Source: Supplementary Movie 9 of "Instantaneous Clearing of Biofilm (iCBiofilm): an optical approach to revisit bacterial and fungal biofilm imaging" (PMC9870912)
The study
The authors soak bacterial and fungal biofilms in a medium that matches their refractive index, so that thick biofilms become transparent and can be imaged through their depth, either fixed or alive.

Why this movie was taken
It is one of three LIVE/DEAD movies of living biofilms of Staphylococcus aureus MR23, a methicillin-resistant clinical isolate. Here the biofilm is treated with the antibiotic vancomycin (VCM); the companion movies use PBS (control) and nisin A. Green (labelled Live) is Syto 9, a nucleic acid dye that enters all cells; red (labelled Dead) is propidium iodide, which enters only cells with damaged membranes. A title card comes first, then a single 3D view in a box with axes in µm (about 650 µm or more in x and y, a little over 110 µm in z). Scale bar 200 µm. A clock at top right reads about 1 h in the last frame. The frame interval, drug dose and exact clearing medium are not given for this movie.

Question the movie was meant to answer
What happens to live and dead staining in the biofilm over time with vancomycin, and where?

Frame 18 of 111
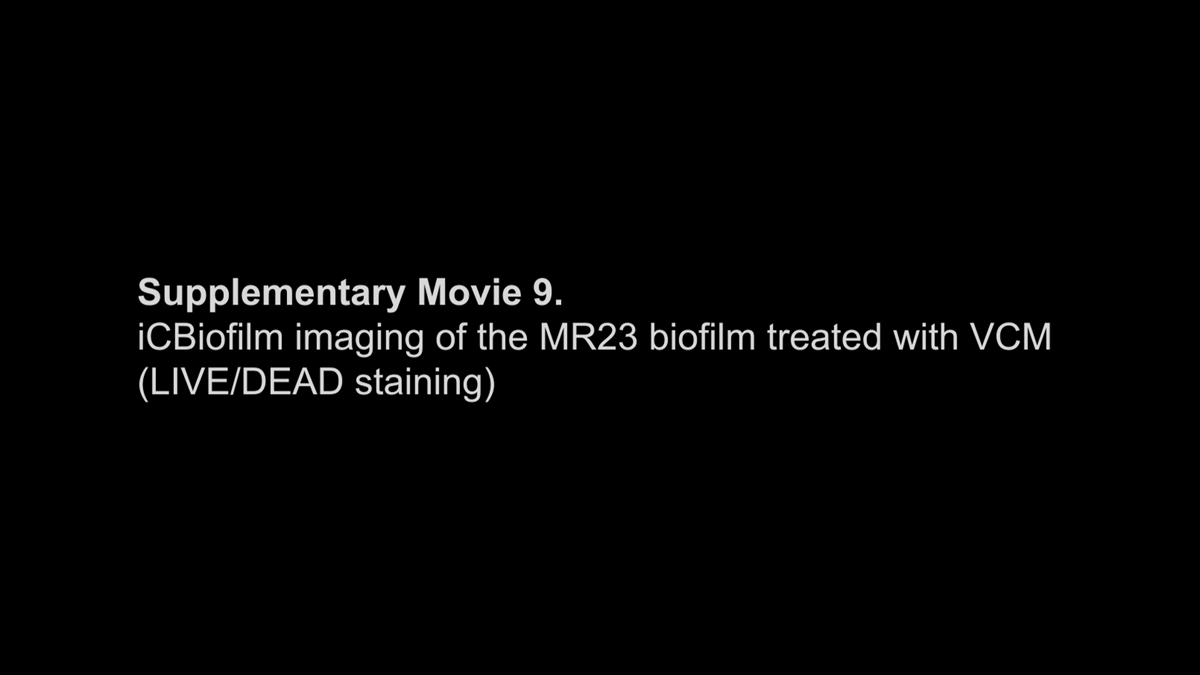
The system is a living biofilm of MR23, a methicillin-resistant *Staphylococcus aureus* isolate: cocci held together in a matrix and imaged through a volume a little over 110 µm deep, though how much of that depth the cells fill is not yet visible. In *S. aureus* biofilms generally, a matrix of polysaccharide, protein and extracellular DNA binds the cells, and nutrient and oxygen gradients leave many deep cells growing slowly.

That physiology matters for vancomycin, which binds the D-Ala-D-Ala ends of cell-wall precursors and blocks peptidoglycan assembly. Methicillin resistance usually rests on PBP2a, an alternative transpeptidase that does not protect against this mechanism. But vancomycin does not puncture membranes directly; it kills slowly (PMC6398423) and mainly where cells are building wall, whereas nisin, the companion treatment, binds lipid II and opens pores (PMC7259672).

Syto 9 enters all cells, while propidium iodide enters only those with breached membranes, so the experiment asks when and at what depth membrane integrity fails. Over about an hour, I would expect modest propidium iodide uptake. A cell without it may still be inhibited or dying, and matrix DNA can also bind the dye (PMC6482146).

The biofilm's state cannot yet be judged: this frame is only the title card naming the strain, drug and stain, so the starting balance of intact and damaged cells remains unknown.

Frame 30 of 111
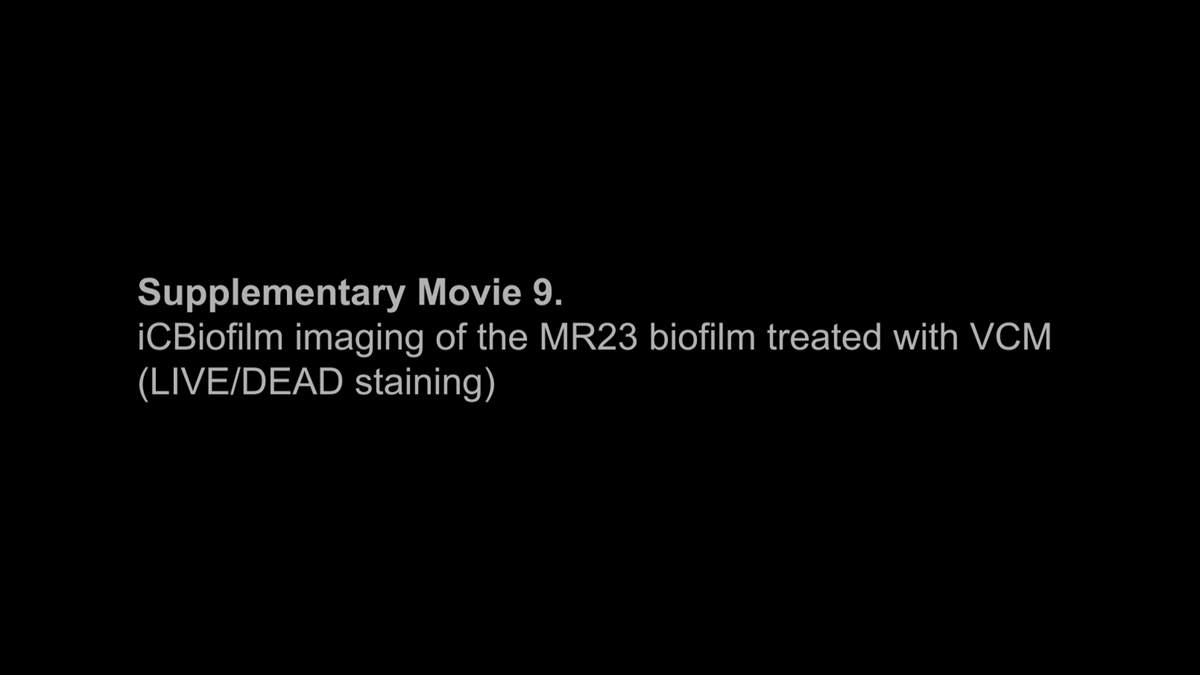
The biofilm has not come into view yet: the title card is only fading out, so these frames say nothing about MR23's response to vancomycin, and no treatment time can be read from them.

When the cells appear, the first volume will matter most. Biofilms of this species usually contain some dead cells and extracellular DNA before any drug arrives, so propidium iodide already present at the start cannot be credited to vancomycin; only a later gain, beyond what the PBS companion movie shows, could be. Location will help too. A front moving in from the exposed surface would suggest that drug or dye penetration sets the pace, since both must diffuse through the matrix, whereas scattered gains through the depth would point to differences between cells, probably in how actively they build wall.

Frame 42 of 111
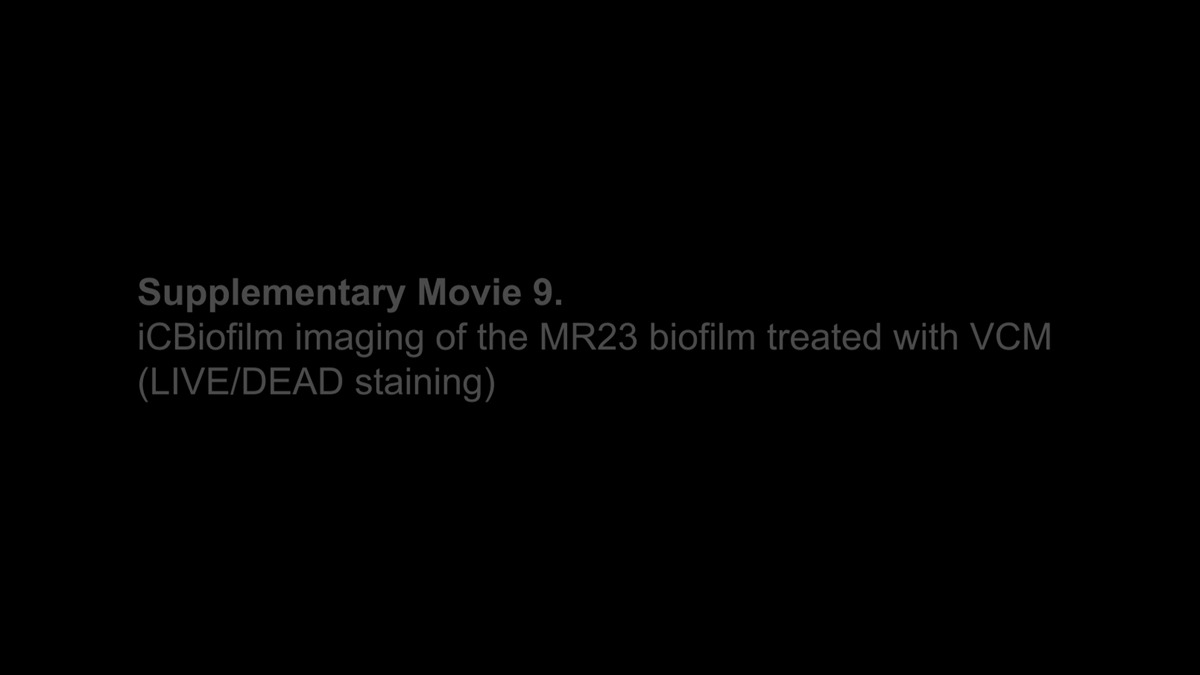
The MR23 biofilm is still out of view, since the title card is only fading further, so this interval adds no evidence about how the cells respond to vancomycin, and no treatment time has visibly elapsed.

One point will help in reading the first volume. Syto 9 and propidium iodide compete for the same nucleic acid, and in LIVE/DEAD staining generally propidium iodide displaces Syto 9 or quenches its emission once it gets in. A cell whose membrane fails should therefore gain propidium iodide and lose Syto 9 at the same place. If Syto 9 instead fades without propidium iodide rising, membrane damage would be a poor explanation; bleaching, dye loss or detachment of cells would be likelier. If propidium iodide rises while Syto 9 holds steady, slow dye entry or binding to matrix DNA would have to be considered alongside killing.

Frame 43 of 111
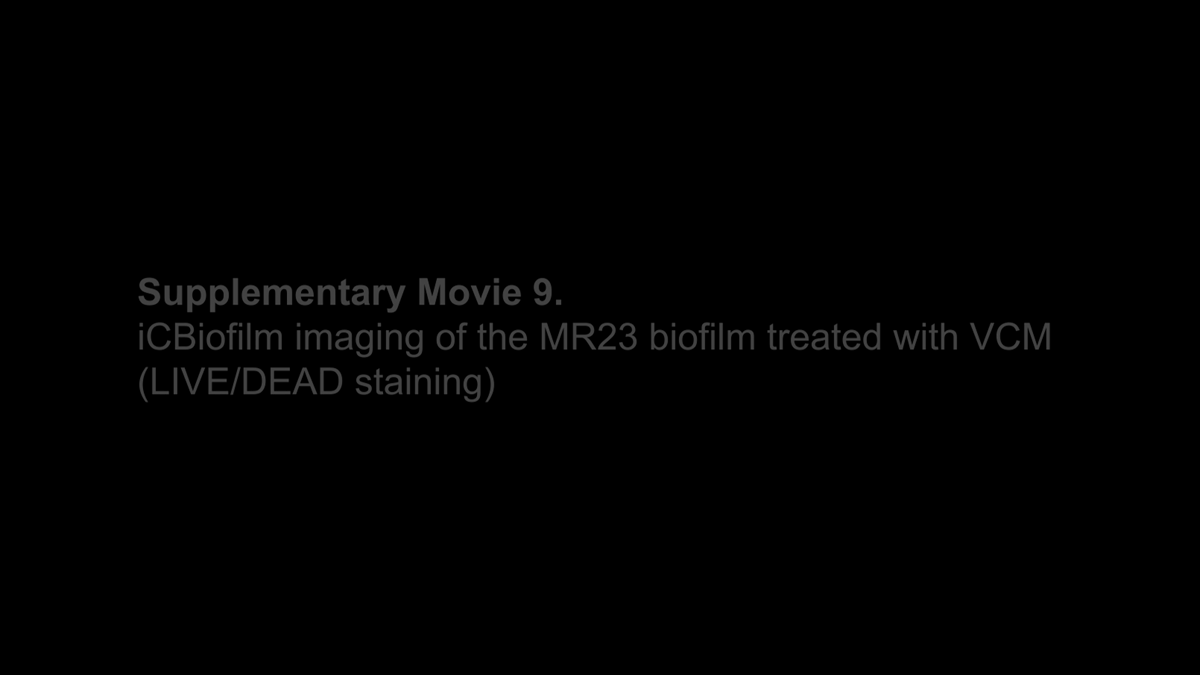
The MR23 biofilm has still not appeared: only the title card dims a little further, so this interval shows neither Syto 9 nor propidium iodide, and the response to vancomycin remains untested. The fading belongs to the title and reports nothing about the cells' membranes or the drug's progress through the matrix.

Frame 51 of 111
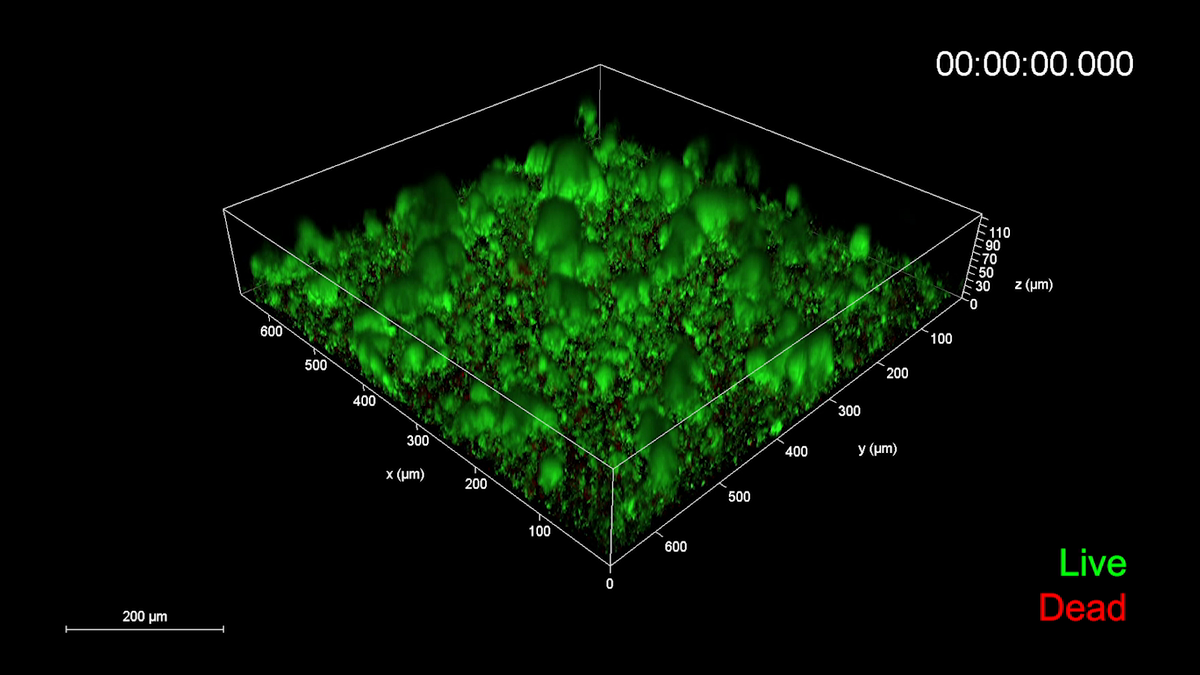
At the clock's zero, the MR23 biofilm is mostly membrane-intact: Syto 9 dominates, and propidium iodide marks only faint, scattered spots. The cocci have built rounded microcolonies, many of the larger ones roughly 50 to 70 µm across, rising from a low, patchy carpet of small clusters. Such mounds probably form as daughter cells stay bound in matrix, with gaps left by uneven growth or detachment.

The visible propidium iodide lies mainly in the carpet between mounds. It probably marks cells that died during growth, or extracellular DNA, and is the baseline against which vancomycin must be judged. The PBS companion biofilm begins with larger, compact propidium iodide clumps, so such pockets do not need the drug. The delay between drug addition and clock zero is unknown, but early damage is limited.

The mounds' surfaces look almost free of propidium iodide, though bright Syto 9 in this projection could hide damaged cells inside. Their dimmer upper parts could reflect uneven dye loading or depth-dependent signal loss, so they are not evidence of death.

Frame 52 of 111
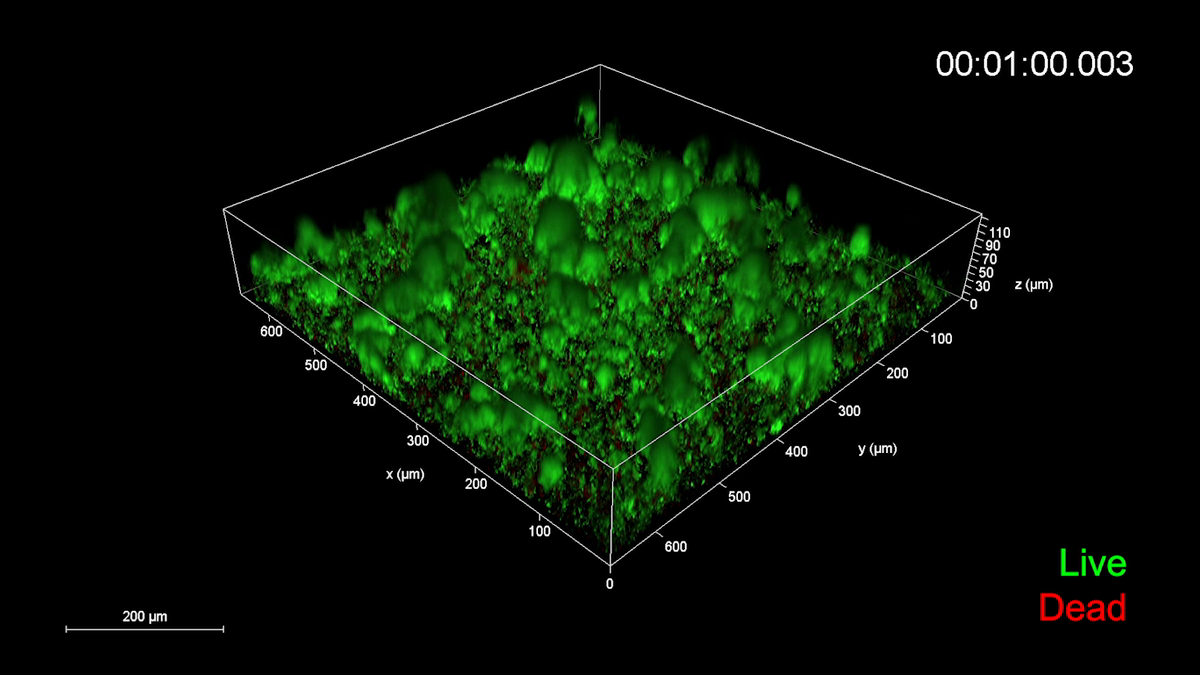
The biofilm keeps its architecture through the first minute on the clock, but its staining is already shifting: Syto 9 drops by roughly a tenth in the carpet and hardly at all in the microcolonies. No mound detaches or collapses; the whole biofilm creeps about a micrometre within the imaged volume, so a small focal shift may contribute to the loss. The propidium iodide patch beside a tall central mound stands out more, mainly because Syto 9 over it falls by about a fifth while propidium iodide itself rises by less than a tenth. That is mostly unmasking of damaged cells or DNA already present, not a new wave of death.

The timing also argues against vancomycin killing here. Blocking wall precursors weakens a coccus only as it tries to grow and divide, a process that takes tens of minutes or longer even in fast-growing *S. aureus*. A change within one minute fits dye redistribution, bleaching or focus better. One-minute sampling is fine enough to follow slow damage, but only a sustained trend would support it.

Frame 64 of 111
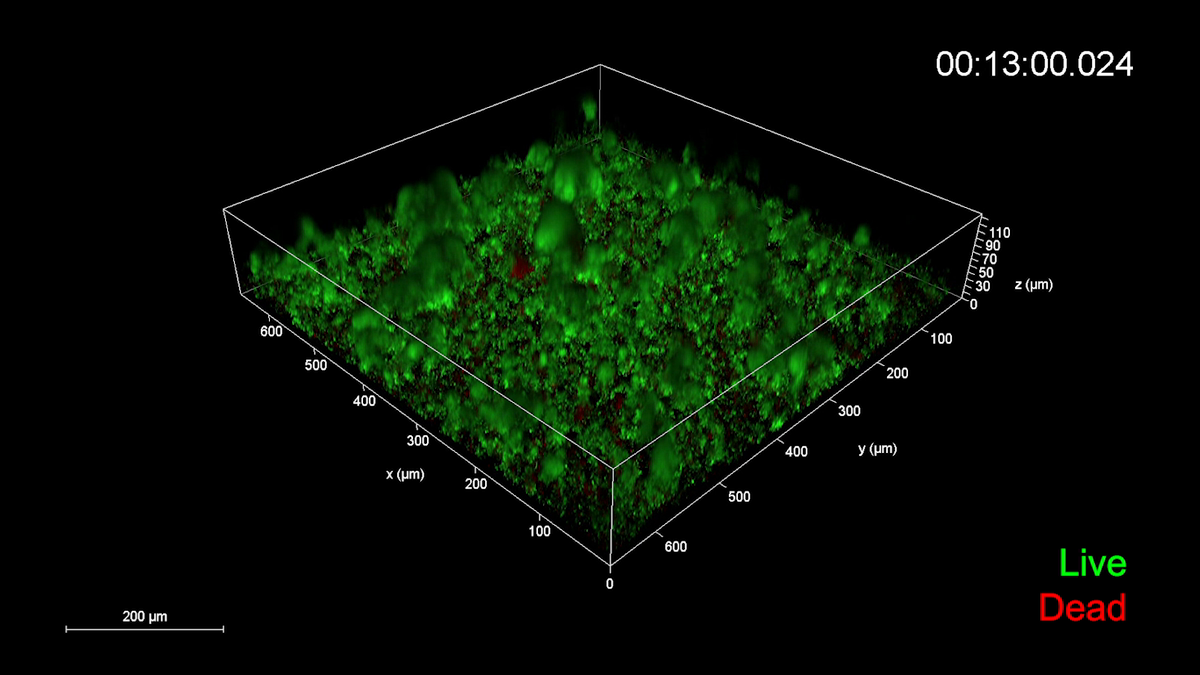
The microcolonies and the carpet both lose Syto 9 over these twelve minutes, by roughly a tenth to a third depending on the place, and the mounds do so without gaining propidium iodide, so membrane failure is a poor explanation. Many mounds dim and look lower, especially smaller ones between the large domes; because dim upper parts drop out of the rendering, this need not mean lost biomass. The loss is steepest in the first six minutes, when the whole biofilm also drifts a few micrometres within the imaged volume. The PBS companion loses about a fifth of its Syto 9 by 13 minutes without such drift, so neither vancomycin nor drift is needed; bleaching or dye redistribution could do it.

One carpet patch beside the tall mound, about 30 µm across, behaves differently. Its propidium iodide rises by about a fifth, mostly within seven minutes, and then holds, while its Syto 9 falls by about half. That paired change fits propidium iodide displacing Syto 9 in a pocket of already damaged cells or extracellular DNA, helped by unmasking. Its early plateau and fixed position point to dye filling a pre-existing pocket, and propidium iodide clumps in the PBS biofilm also become more prominent over this period. No front advances from the exposed surface, so vancomycin has not yet visibly caused widespread membrane damage.

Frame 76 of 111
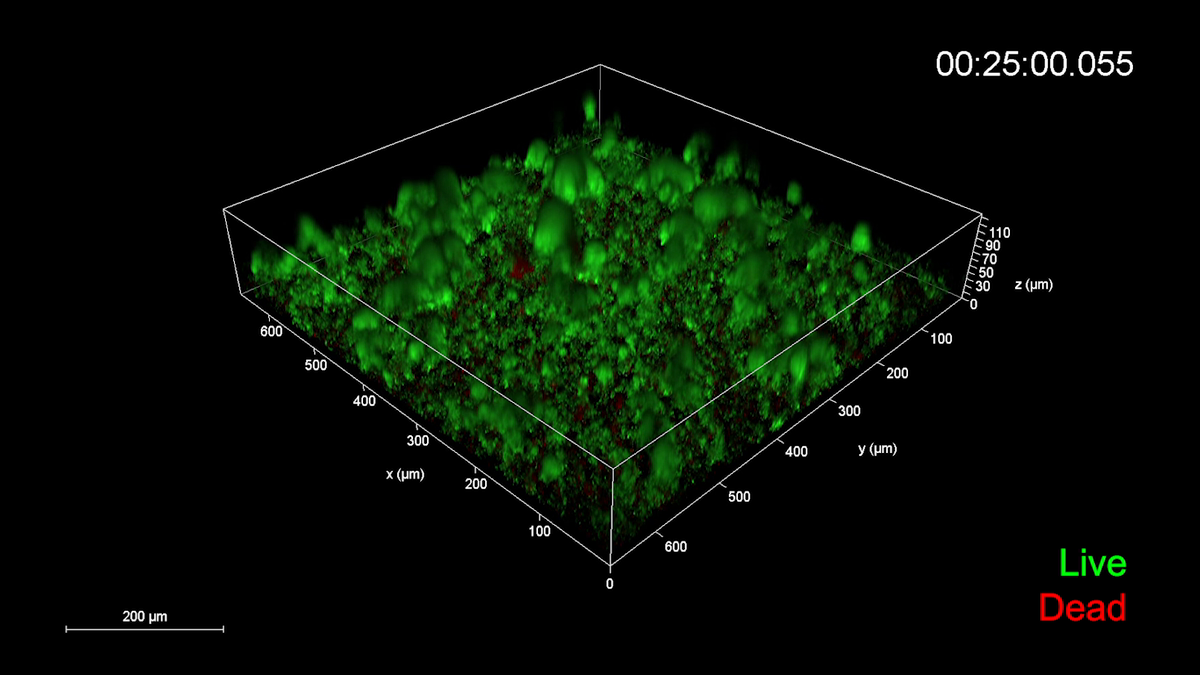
The biofilm's Syto 9 reaches its lowest point at about 20 minutes and then turns upward, most strongly in the microcolonies. Mounds that had faded re-emerge in their old positions as rounded domes, gradually and most clearly after about 19 minutes. The carpet keeps dimming until about 22 minutes and has only begun to recover by 25. Twelve minutes is too short for slow-growing biofilm cocci to rebuild such mounds, so the cells were almost certainly there throughout, and bleaching alone cannot explain the return. The biofilm no longer shifts within the imaged volume, so focal drift is also unlikely. Syto 9 is probably re-equilibrating with cells inside the dense mounds, although a change in optical clarity could also let more signal out.

The PBS companion reaches its Syto 9 minimum at about 21 minutes too, though it recovers far more weakly, so the timing of the turn cannot be credited to vancomycin.

The main propidium iodide patch keeps its place without a lasting spread, and it weakens a little as Syto 9 returns. The recovering mounds show no obvious propidium iodide, so their visible cells remain largely membrane-intact at 25 minutes, though vancomycin may still be blocking wall synthesis.

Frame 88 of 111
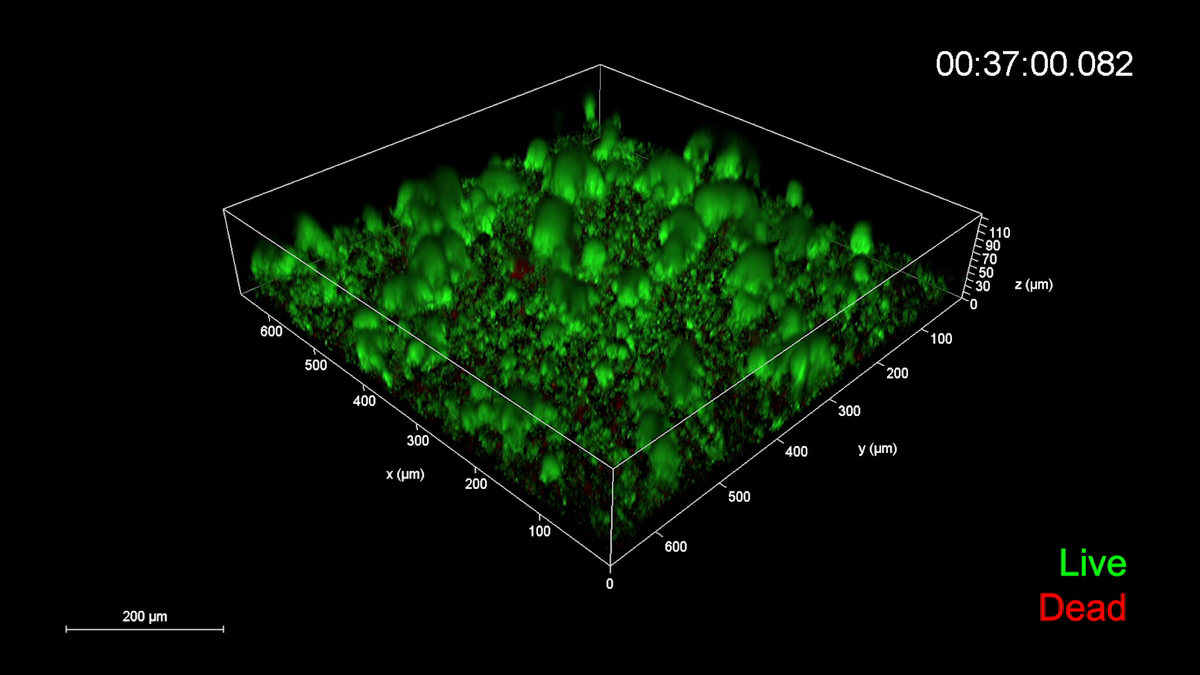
The microcolonies keep gaining Syto 9, returning to about their starting level, and show no propidium iodide on their visible surfaces, so 37 minutes on the clock brings no visible wave of membrane failure. The gain is steepest in the first six minutes of this interval and then slows: mounds brighten in place and their rounded outlines sharpen, including several that were barely visible at 25 minutes. Continued dye equilibration in dense, matrix-bound clusters fits this best, though slow entry of the clearing medium could also let more of their signal out. Growth is less likely, because the mounds fill in along existing outlines.

Most of the carpet recovers too, by about a tenth, and its clusters stand out more sharply from the gaps between them; there is no general loss of carpet cells to explain. The main propidium iodide patch has not spread and looks slightly weaker as Syto 9 recovers over it, which supports a pre-existing pocket.

In the nisin companion, propidium iodide has taken over most of the carpet by this time. The dye can therefore reach and report breached cells there within minutes, and its absence here is informative. Vancomycin may already be blocking wall synthesis, but slow-growing cells would probably tolerate that for now, and these dyes cannot report it.

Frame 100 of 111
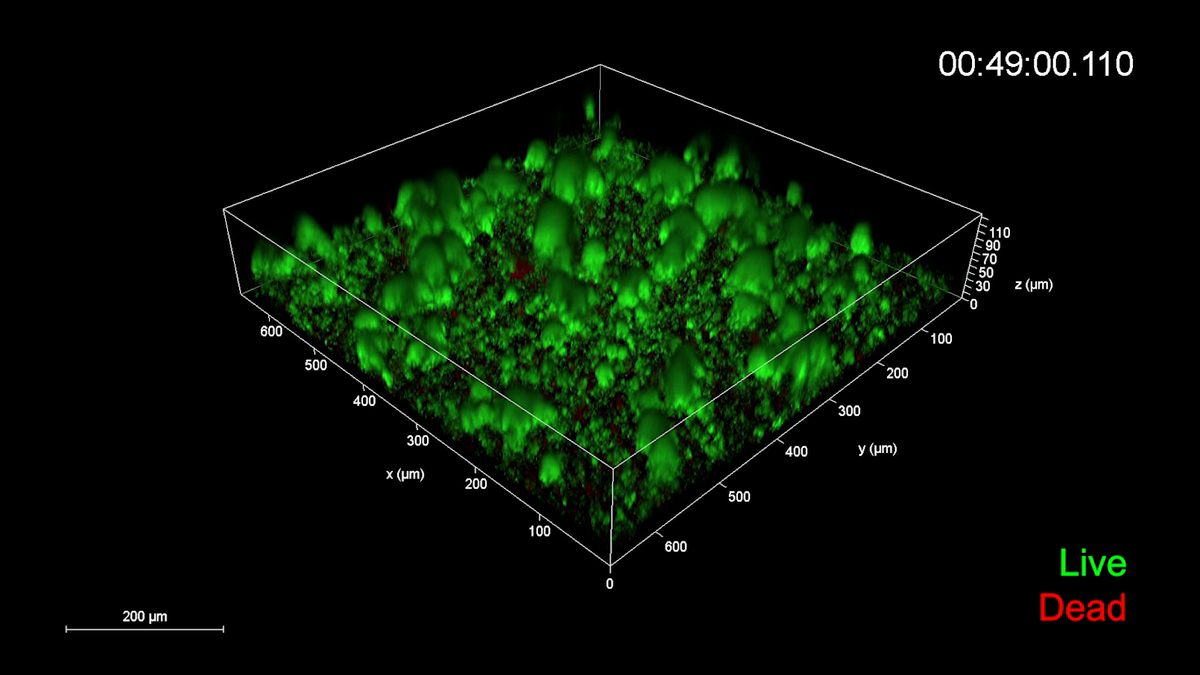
The biofilm's Syto 9 recovery levels off: total signal peaks at about 46 minutes and the microcolonies gain little over these twelve minutes, with visible surfaces still free of propidium iodide. Mounds that lagged earlier fill in within their existing outlines, while mounds that were already bright barely change or slip back slightly. This slowing fits dye or clearing medium nearing equilibrium inside dense clusters better than growth.

The main propidium iodide patch holds its place and stays somewhat below its early maximum. A second, smaller pocket, about 10 µm across and wedged beside a mound near the biofilm's edge, becomes distinct. Its propidium iodide rises only slightly while the Syto 9 over it falls by about a quarter, so it is mostly unmasked; a few newly permeable cells remain possible. It is a single spot, not a front.

In other work, vancomycin moves through *S. aureus* biofilm depth much more slowly than through water (PMC12647763). Slow penetration alone cannot explain the result here, though, because the exposed mound surfaces, which should meet the drug first, also keep intact membranes. Those cells are probably growing too slowly for blocked wall synthesis to have ruptured them yet.

